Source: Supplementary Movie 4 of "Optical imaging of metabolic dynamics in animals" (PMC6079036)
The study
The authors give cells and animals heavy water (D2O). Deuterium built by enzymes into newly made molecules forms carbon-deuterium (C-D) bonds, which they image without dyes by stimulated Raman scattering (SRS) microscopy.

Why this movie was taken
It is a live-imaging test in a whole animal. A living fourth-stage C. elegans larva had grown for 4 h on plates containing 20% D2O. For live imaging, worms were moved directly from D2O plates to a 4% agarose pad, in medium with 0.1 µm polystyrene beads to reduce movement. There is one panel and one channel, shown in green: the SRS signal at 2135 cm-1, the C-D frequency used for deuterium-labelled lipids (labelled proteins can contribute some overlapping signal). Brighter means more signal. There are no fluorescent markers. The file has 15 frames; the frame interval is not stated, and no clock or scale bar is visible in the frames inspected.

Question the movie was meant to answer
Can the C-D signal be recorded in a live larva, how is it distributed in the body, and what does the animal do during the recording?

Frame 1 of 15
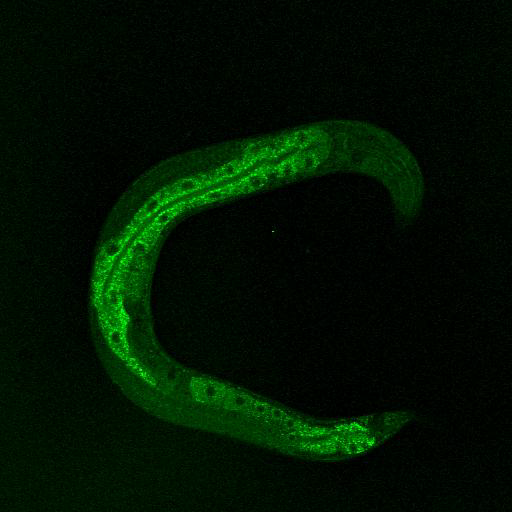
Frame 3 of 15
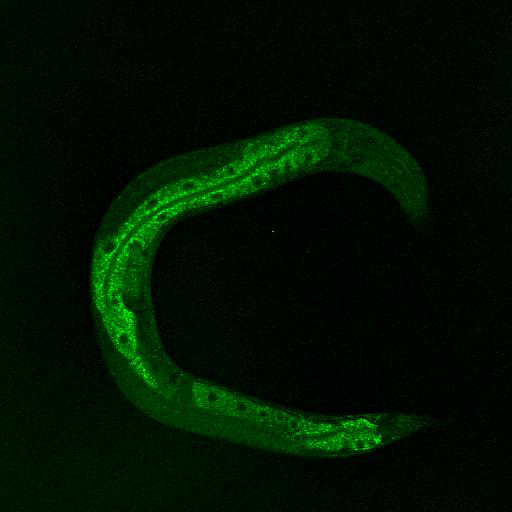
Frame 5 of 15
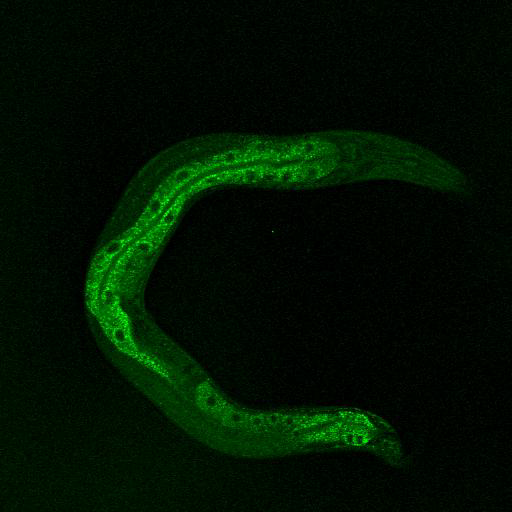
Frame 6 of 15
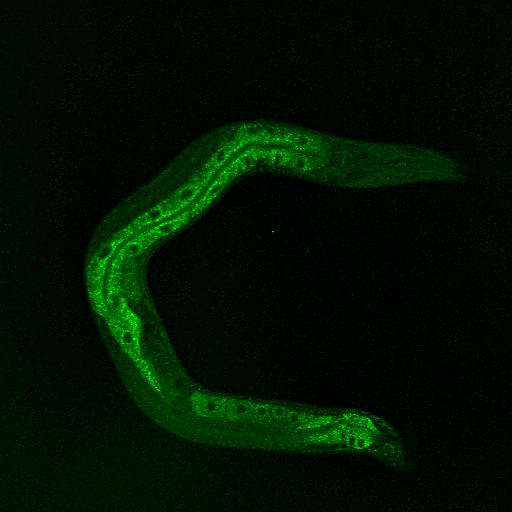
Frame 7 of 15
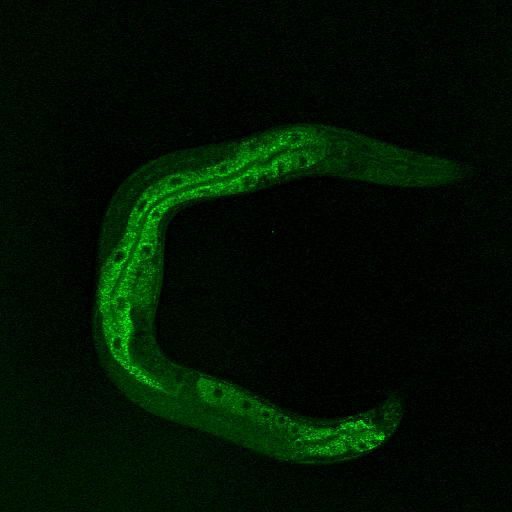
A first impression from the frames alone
Label is strong in presumed oocytes but weak in the presumed distal germline. The frames show a row of smooth cells, the largest one toward mid-body, clearly brighter than the smooth strip taken to be the distal arm. Established knowledge: distal germ cells proliferate and must make membrane and protein, while late oocytes take up yolk made by the gut. Inference: if both identities are right, new label reaches the germline largely through growth or uptake in the oocyte rather than through division in the distal arm. Oocytes in a larva called fourth stage also suggest an animal close to adulthood, when yolk supply begins, so the 4 h label may have caught the onset of gut-to-oocyte transfer.

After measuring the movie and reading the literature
Developing eggs look brighter than dividing germ cells
In this one worm the largest developing egg carries about twice the new-molecule signal of the neighbouring germline, a contrast the authors already report in young adults and one that is almost the same for total lipid signal.

The first reader read a row of bright smooth cells beside a dim smooth strip as oocytes labelled more strongly than the distal germline. What cannot be tested comes first: there is one animal, no marker, no mutant, no separation of lipid from protein, and no raw intensity scale. So the route of the label and its rate are open here.

The brightness difference is real. The largest cell exceeds the strip in 15 of 15 frames, by 2.10 times on average (1.90-2.31). Smaller cells in the row exceed it by about 1.5-1.75 times in the four frames measured by hand. Off resonance, 0 of 15 frames show the difference, although that movie is focused slightly differently. Nothing is saturated or repeated.

The identities are inferred but likely: a single file of cells with nuclei, growing toward mid-body, near a slit-like mark where the vulva should be. They suggest an animal at or just past the last molt, although the movie is titled fourth stage. I could not resolve a matching row in the other gonad arm.

The measurement that goes against the stronger reading is total lipid C-H. In movie 5, apparently the same animal, the same cell exceeds the strip by 2.12 times in 15 of 15 frames. C-D per C-H is therefore 0.99 before off-resonance subtraction, 1.27 after it at equal scale, and 0.99-1.73 across the scalings tried. The picture mainly shows that oocytes hold more lipid; it does not show that they are labelled faster. Nor does it show that dividing cells make little: protein label overlaps this band, and the paper reports active protein synthesis in mitotic and meiotic cells.

The source paper already makes the central point. Its Fig. 7b shows a bright oocyte row beside a dim distal arm in a day-0 adult, with ratio maps, and its text describes lipid deposition restricted to late oocytes. Other papers I opened supply the usual cause: gut-made yolk enters the three most proximal oocytes through RME-2 from the L4-adult molt, and oocyte lipid rises steeply at the last positions. The worm figures and supplementary worm figures add nothing further.

What is left is that this one 'fourth stage' animal already has labelled oocytes while the L4 panel of Fig. 7b has none. Late staging is the simplest account. I judge the observation confirmed, the interpretation partly supported, and the finding already in the source paper.

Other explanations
1. Pool size alone: both compartments are labelled to the same fraction and oocytes just hold more material. For: contrast 2.10 in C-D and 2.12 in C-H; per-C-H ratio 0.99. Against: 1.27 after off-resonance subtraction at equal scale, and oocytes stand out in the paper's C-D/C-H map of a day-0 adult. As the sole cause 0.4; as the main contributor to what the eye sees 0.75.
2. Protein overlap at 2135 cm-1 lifting the strip. For: the paper's D-protein spectrum is well above zero at 2135 and protein label is strong in the germline. Would make the strip's lipid label lower than it looks; cannot be unmixed here. Some contribution 0.6.
3. Non-resonant or scattering artefact as the cause of the bright row: 0.03; 0 of 15 frames show it off resonance, with the caveat of a slightly different focus.
4. Focus difference between row and strip: 0.05; both lie in one plane and the ratio holds through all poses.
5. Gut cells or embryos: 0.03; no granular gut texture, graded sizes, single file.
6. Lipid made inside the oocytes rather than imported: 0.2; untested here.

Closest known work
Nearest: PMC6079036 (source; passages and figures opened). Same: D2O label, 2135 band, oocytes brighter than distal arm, C-H normalisation. Differs: shown in a day-0 adult after 3 h with no bright row in L4, whereas this movie is called L4, 4 h, and has one. PMC4989181 (passages opened): label-free CARS in day-1 adults, 50% lipid rise from the -2 to -1 oocyte; same graded filling, but total lipid. PMC6736625 (passages opened; review): yolk loads the three most proximal oocytes by RME-2; vitellogenesis starts at the L4-adult molt. Abstracts only: PMC4631354 (isotope turnover of worm phospholipids), PMC12507027 and PMC11211535 (vitellogenin secretion and provisioning). Left as new: only that one animal labelled fourth stage already has labelled oocytes, most simply a staging matter.

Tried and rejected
Saturation, bleaching and repeated frames as causes. Off-resonance background as the cause of the bright row: 0 of 15 frames. A fixed bright speck as a scale reference between movies: similar early (168 and 158) but too variable later. A firm C-D/C-H ratio: depends on unknown scaling. The other gonad arm as a second count: identity unclear and two strip patches missed the body. The idea that new label reaches the germline rather through growth or uptake than division: not supported by this movie, and the paper's protein channel shows active synthesis in mitotic and meiotic cells.

